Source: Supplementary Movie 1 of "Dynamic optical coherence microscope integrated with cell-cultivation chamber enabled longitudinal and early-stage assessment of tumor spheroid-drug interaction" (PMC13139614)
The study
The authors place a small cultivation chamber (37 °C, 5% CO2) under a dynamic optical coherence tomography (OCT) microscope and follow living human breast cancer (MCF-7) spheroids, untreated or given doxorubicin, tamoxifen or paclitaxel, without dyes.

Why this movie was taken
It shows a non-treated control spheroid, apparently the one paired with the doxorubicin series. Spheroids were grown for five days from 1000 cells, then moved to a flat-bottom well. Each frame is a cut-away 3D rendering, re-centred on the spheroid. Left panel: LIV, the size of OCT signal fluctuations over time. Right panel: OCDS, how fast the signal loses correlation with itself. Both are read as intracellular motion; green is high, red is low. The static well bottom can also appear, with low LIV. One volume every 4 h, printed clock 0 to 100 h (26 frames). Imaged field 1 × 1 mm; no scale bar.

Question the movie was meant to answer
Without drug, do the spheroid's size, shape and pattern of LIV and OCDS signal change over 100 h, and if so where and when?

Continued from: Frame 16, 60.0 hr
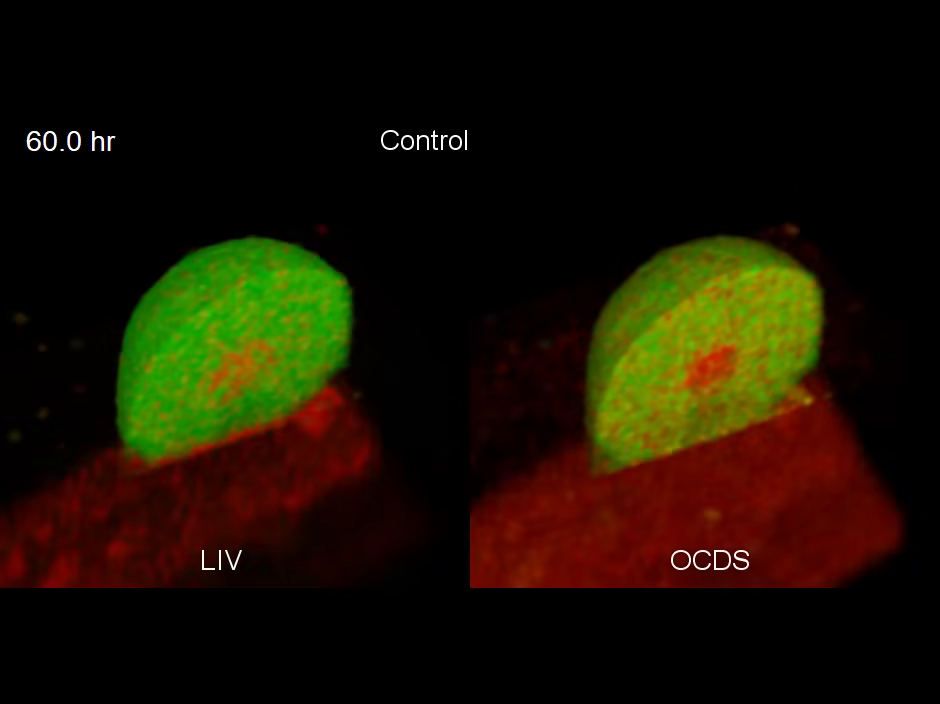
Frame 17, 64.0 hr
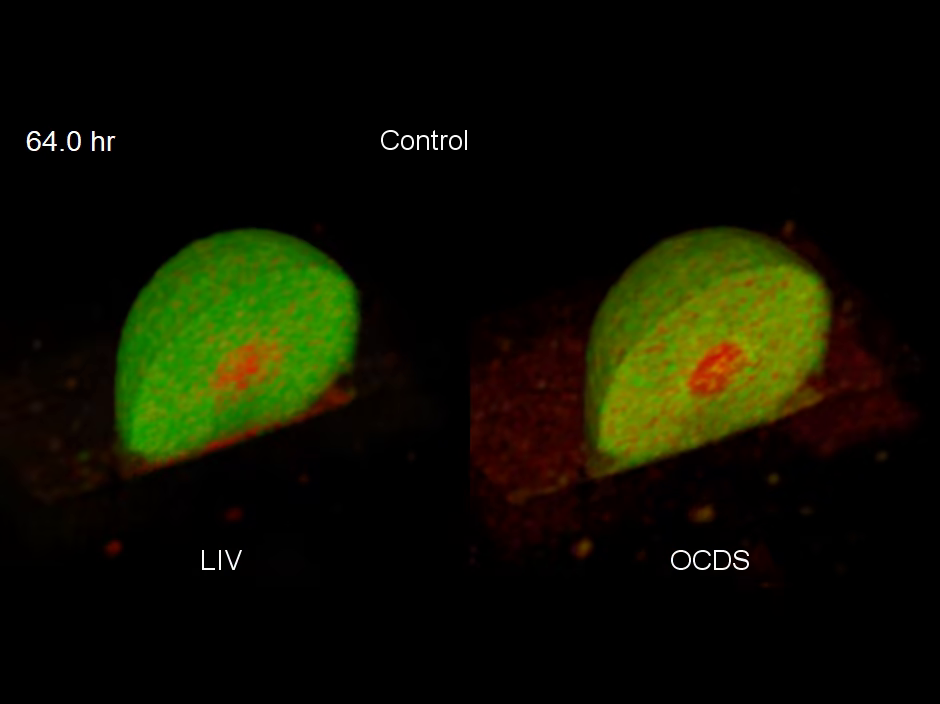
The deep cells' slow core is now sharply bounded and continues the broadening under way since 44 h. Low OCDS fills a fuller oval at the same site, roughly 15% larger than at 60 h, and the LIV cluster there has become denser and lower, so the cells have lost amplitude as well as speed of motion. A few more cells at the border have probably slowed as the diffusion path lengthened. A cut passing nearer the core's middle could give one such gain, but less easily a run of them. Streaks of intermediate OCDS remain inside the oval, which weakens my 60 h suggestion that slowing was becoming more uniform; some motion persists there, and quiescence and death still cannot be separated.

The surrounding cells stay active right up to the core. The smooth, cohesive mass gains about 3% in width and height, probably through continued proliferation. The tag at its base remains attached, and the loss of most of the sheet below is a change in how the well bottom is rendered, not tissue loss.

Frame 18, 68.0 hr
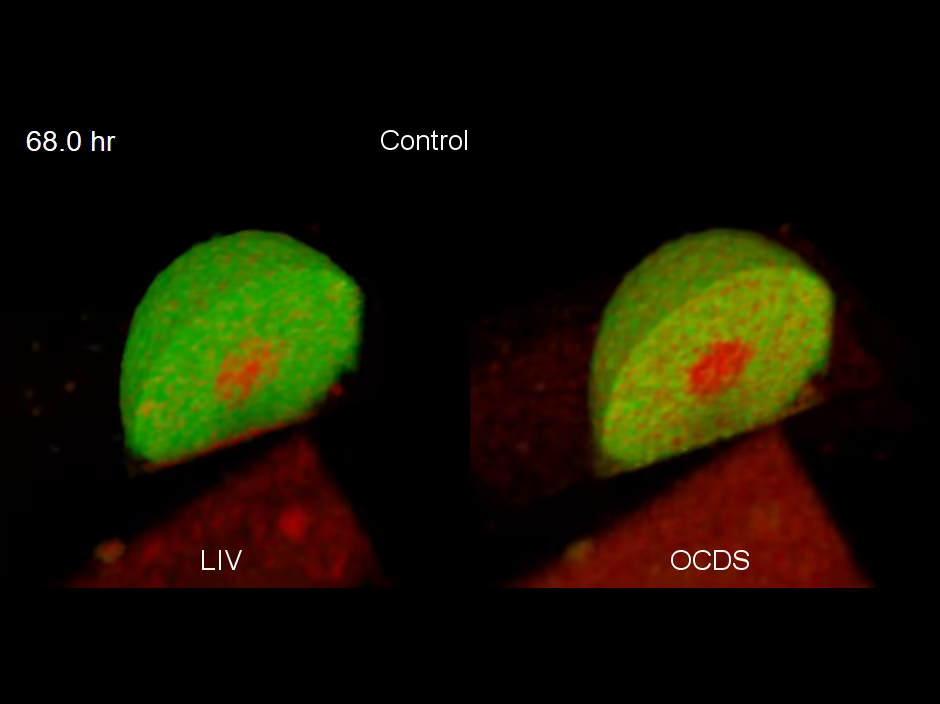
The deep cells' slow core has enlarged again. Low OCDS fills the same central site more solidly, with only a trace of the intermediate streaks seen four hours ago, and its area is about a third greater than at 64 h, with gains in both length and breadth and a slightly more ragged border. Slowing has probably reached more cells at the edge while becoming more uniform within, which revives my 60 h reading that the 64 h streaks had weakened. LIV there stays patchy and changes little, so some motion of sizeable amplitude remains, and quiescence and death still cannot be separated.

The surrounding cells stay highly active, and the mass does not measurably enlarge, so this step adds no support for growth lengthening the diffusion path; continued nutrient or oxygen depletion, or a cut nearer the core's middle, could enlarge the patch instead. The tag at the base looks smaller and more broken, but rendering varies there, and the new sheet below is the static well bottom.

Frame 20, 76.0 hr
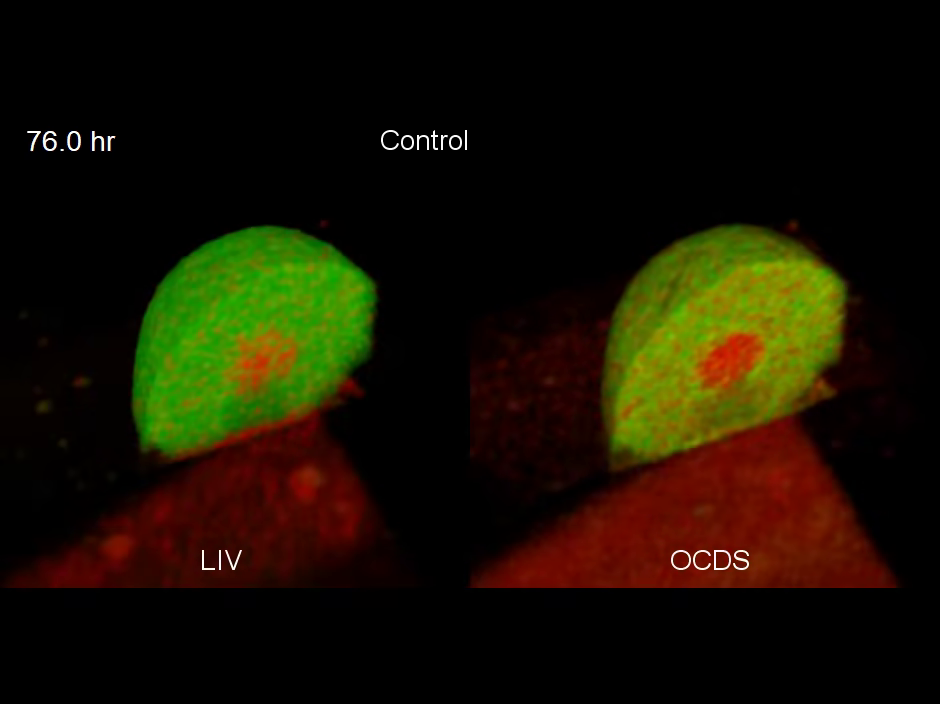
The deep cells' slow core has stopped broadening for now. Low OCDS still marks the centre at 72 and 76 h, about a fifth smaller and more broken at 72 h, then back close to its 68 h extent as a fuller oval. The core reached at 68 h has therefore held for 8 h without further spread, as expected if oxygen or nutrient use by the active rim sets a nearly steady limit, though neither is measured. Fine intermediate streaks persist near the core's lower border, so my 68 h reading of increasingly uniform slowing was too strong.

The matching LIV cluster fades at 72 h and returns broader but looser at 76 h. This is within its earlier swings, so spreading loss of amplitude is not established over these hours.

The surrounding cells stay active and the mass gains no measurable width, so net enlargement has paused since 64 h. Tissue beneath the core looks dimmer in both maps while keeping the hue of active tissue. In this group's earlier maps brightness came from OCT intensity and hue from the motion measure (PMC10858208), so the dim band probably reflects light lost in or above the core rather than quiet cells. The tag is still at the base; the notch above it looks sharper, but a shifted cut could explain that, and nothing shows detachment.

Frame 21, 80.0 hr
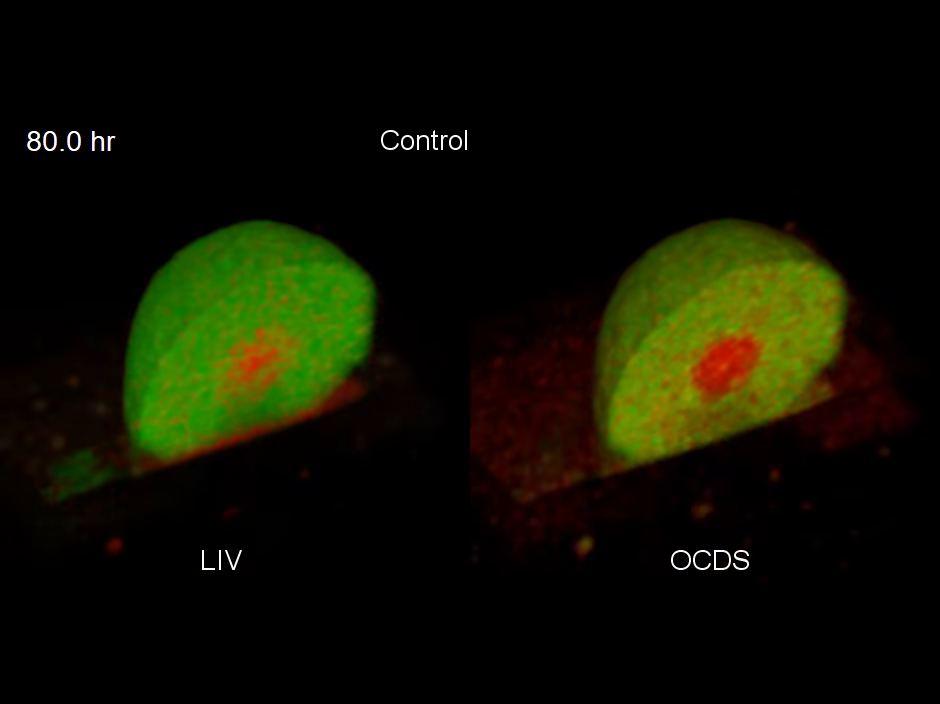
The deep cells' slow core expands again after its pause at 72-76 h. Low OCDS spreads into the lower border, where intermediate streaks lay at 76 h, giving a fuller oval with only a faint streak inside and about a quarter more area, mostly through greater breadth. More border cells have probably slowed, so the near-steady limit I proposed at 76 h is now less secure, although one step must last before it counts as growth. LIV stays ragged with a slightly denser centre, so OCDS still marks the core better than amplitude.

The mass is at most 2-3% wider and slightly taller, with a smooth, cohesive surface. Continued proliferation could give this, but OCDS shows almost no gain in width, so renewed growth is doubtful.

The outer cells remain active. The notch above the basal tag has smoothed, arguing against detachment there. A new high-LIV patch beside the base has low OCDS and is probably part of the well-bottom signal, not cell outgrowth.

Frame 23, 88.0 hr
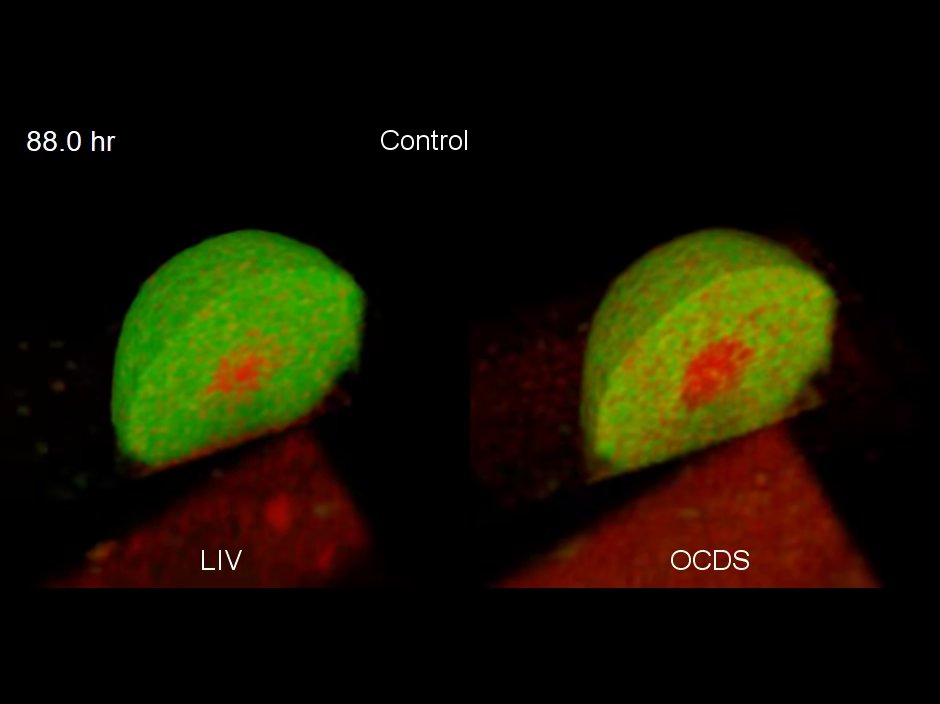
The spheroid's cells keep the mass close to the size reached at 80 h: width and height barely change through 84 and 88 h. The steady enlargement seen up to about 64 h has therefore given way to near-standstill, with any remaining gains close to the variation expected from shifted cuts.

The deep cells' slow core persists, but its border roughens. The full OCDS oval becomes more elongated at 84 h and ragged at 88 h, with streaks of intermediate OCDS again inside and at most a marginal gain in length. Its larger area of 80 h is kept, while the filling-in I noted then did not continue, so a near-steady supply limit regains some support. The LIV cluster fades at 84 h, then returns denser, within its earlier swings.

Outside the core, the still active tissue looks more mottled in both measures at 88 h. Small groups of cells may differ more in activity, but one frame cannot exclude measurement variation. The notch above the basal tag is sharper again without visible detachment, and the high-LIV patch beside the base has disappeared, further arguing against outgrowth.

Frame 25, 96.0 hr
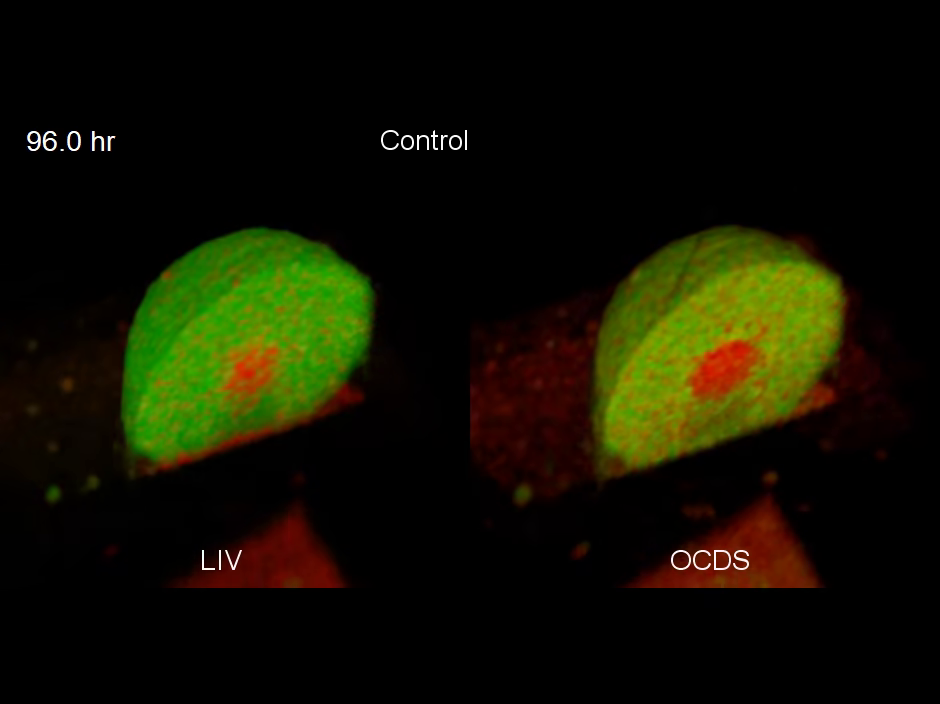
The deep cells keep a slow core that has firmed up without spreading. Low OCDS remains ragged and streaked with intermediate values at 92 h, then fills a smoother, more solid oval at 96 h, about a tenth smaller in area than at 88 h. The roughened border I noted at 88 h was therefore not the start of the core breaking up or advancing outward. This fits a nearly steady oxygen or nutrient limit, although the tissue was re-centred differently at 96 h and a slightly shifted cut could account for the small loss of area. The matching LIV cluster is tighter but still ragged, so quiescence and death remain indistinguishable.

The surrounding cells stay active up to the core, and their mottling forms no new quiet zone. The mass gains no measurable width, extending the growth pause since 80 h. The basal tag now has lower OCDS; because it already had low LIV and may be debris or well-bottom signal, this need not mean that cells there are slowing. It shows no detachment.

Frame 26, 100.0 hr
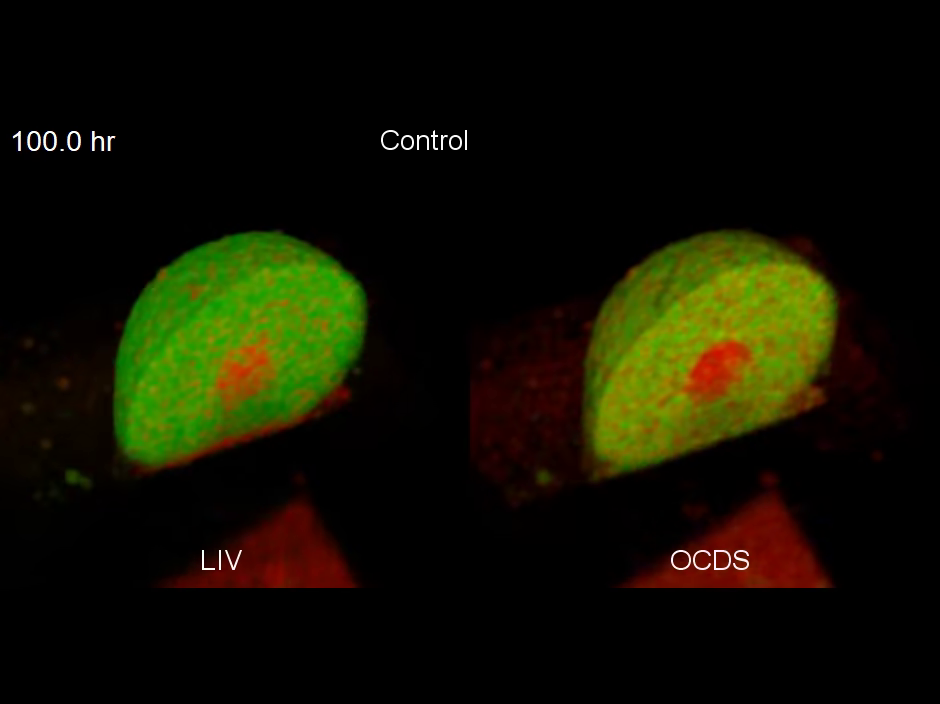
The deep cells end the series with a sharply bounded slow core that is still not spreading. Low OCDS fills an oval at the same central site, with a smoother border and about the same extent as at 96 h. LIV there is slightly broader and more even, so it now overlaps the slow patch better, although such gains in LIV have reversed before. The core's firmness at 96 h has lasted through a second re-centring, so a favourable cut is a less likely explanation.

The outer cells stay active, and the mass holds its width and smooth outline. The basal tag's OCDS is moderate again, so slowing there at 96 h is doubtful.

Over 100 h without drug, the spheroid became about a third wider, mostly by 64-68 h. Its low-OCDS core faded after 0 h, returned firmly from 44 h, spread outward until about 80-88 h and then levelled off or shrank slightly, ending about twice as long and four times larger in area than at 0 h. From 44 h the active tissue on either side of the core stayed nearly constant in thickness while the spheroid grew, as expected if a fixed supply distance sets the border, but oxygen, quiescence and death were not measured.

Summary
An MCF-7 spheroid has no blood supply, so its outer cells use oxygen and nutrients before these reach the centre. ATP-driven movement of organelles, vesicles and cytoskeleton probably makes the light fluctuate, so LIV and OCDS report activity but not viability.

At 0 h the spheroid was compact and active, with a small central core low in OCDS and, more raggedly, in LIV. Within 4 h the low-OCDS core faded, and up to 40 h it returned only weakly, mainly at 12 and 36 h. LIV kept a central cluster throughout, which widened from about 32 h. From 44 h low OCDS marked the centre consistently and spread outward until about 80-88 h, then levelled off or shrank slightly. It ended as a sharply bounded oval about twice as long, and four times larger in area, than at 0 h. LIV there stayed patchier.

The surrounding cells stayed active and cohesive. The mass grew almost steadily to about 64-68 h and little after 80 h, ending roughly a third wider, probably through proliferation. A supply limit probably sets the core's border. In earlier untreated MCF-7 spheroids a similar core widened over days and coincided with dead cells (PMC10858208), but hypoxia, quiescence and death were not measured here.

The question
The movie answers most of this for one spheroid. Size changes: width rises about 36% and the outlined area about 70%, mostly by 64-68 h. Shape stays a smooth, cohesive dome; the notch and tag near the base vary in appearance, but the tag is there from 0 h. The outer tissue keeps high LIV and OCDS throughout. The centre changes most: low OCDS is compact at 0 h, almost absent at 4, 8 and 40 h, firm from 44 h and largest at 80-88 h, while the LIV core also grows about fourfold in area overall, less evenly. The core rises from about 3% to 6-7% of the outlined area. One spheroid, a single cut and no scale bar prevent firm rates or volumes.

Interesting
1. From 44 h the active tissue on either side of the core keeps nearly the same thickness, while the core accounts for almost all of the further growth along the cut. A fixed diffusion distance for oxygen or a nutrient predicts this. Confidence is moderate, because one section was measured; segmenting whole volumes and measuring oxygen with microsensors would test it.

2. The low-OCDS core fades within 8 h of the start while the LIV core remains in the same section. Two doxorubicin-treated spheroids of the study do the same, so neither the cut nor the drug explains it. Recovery of inner cells after transfer, or a change in recording conditions, could. Low OCDS may also not mean slow: in an earlier MCF-7 spheroid a low late-delay OCDS core held very fast fluctuations, attributed to necrosis (PMC10505213). I am fairly sure of the fading, not its cause; oxygen and temperature logs, short-delay OCDS, and sections stained for hypoxia, Ki-67 and cleaved caspase-3 would help.

3. From about 60 h tissue beneath the core dims in both maps but keeps the hue of active tissue. In this group's earlier maps brightness came from OCT intensity and hue from the motion measure (PMC10858208), so the core or the thicker tissue above it probably removes more light, perhaps through condensed cells or nuclei. Confidence is moderate for the dimming and low for its cause; attenuation maps and histology would test it.

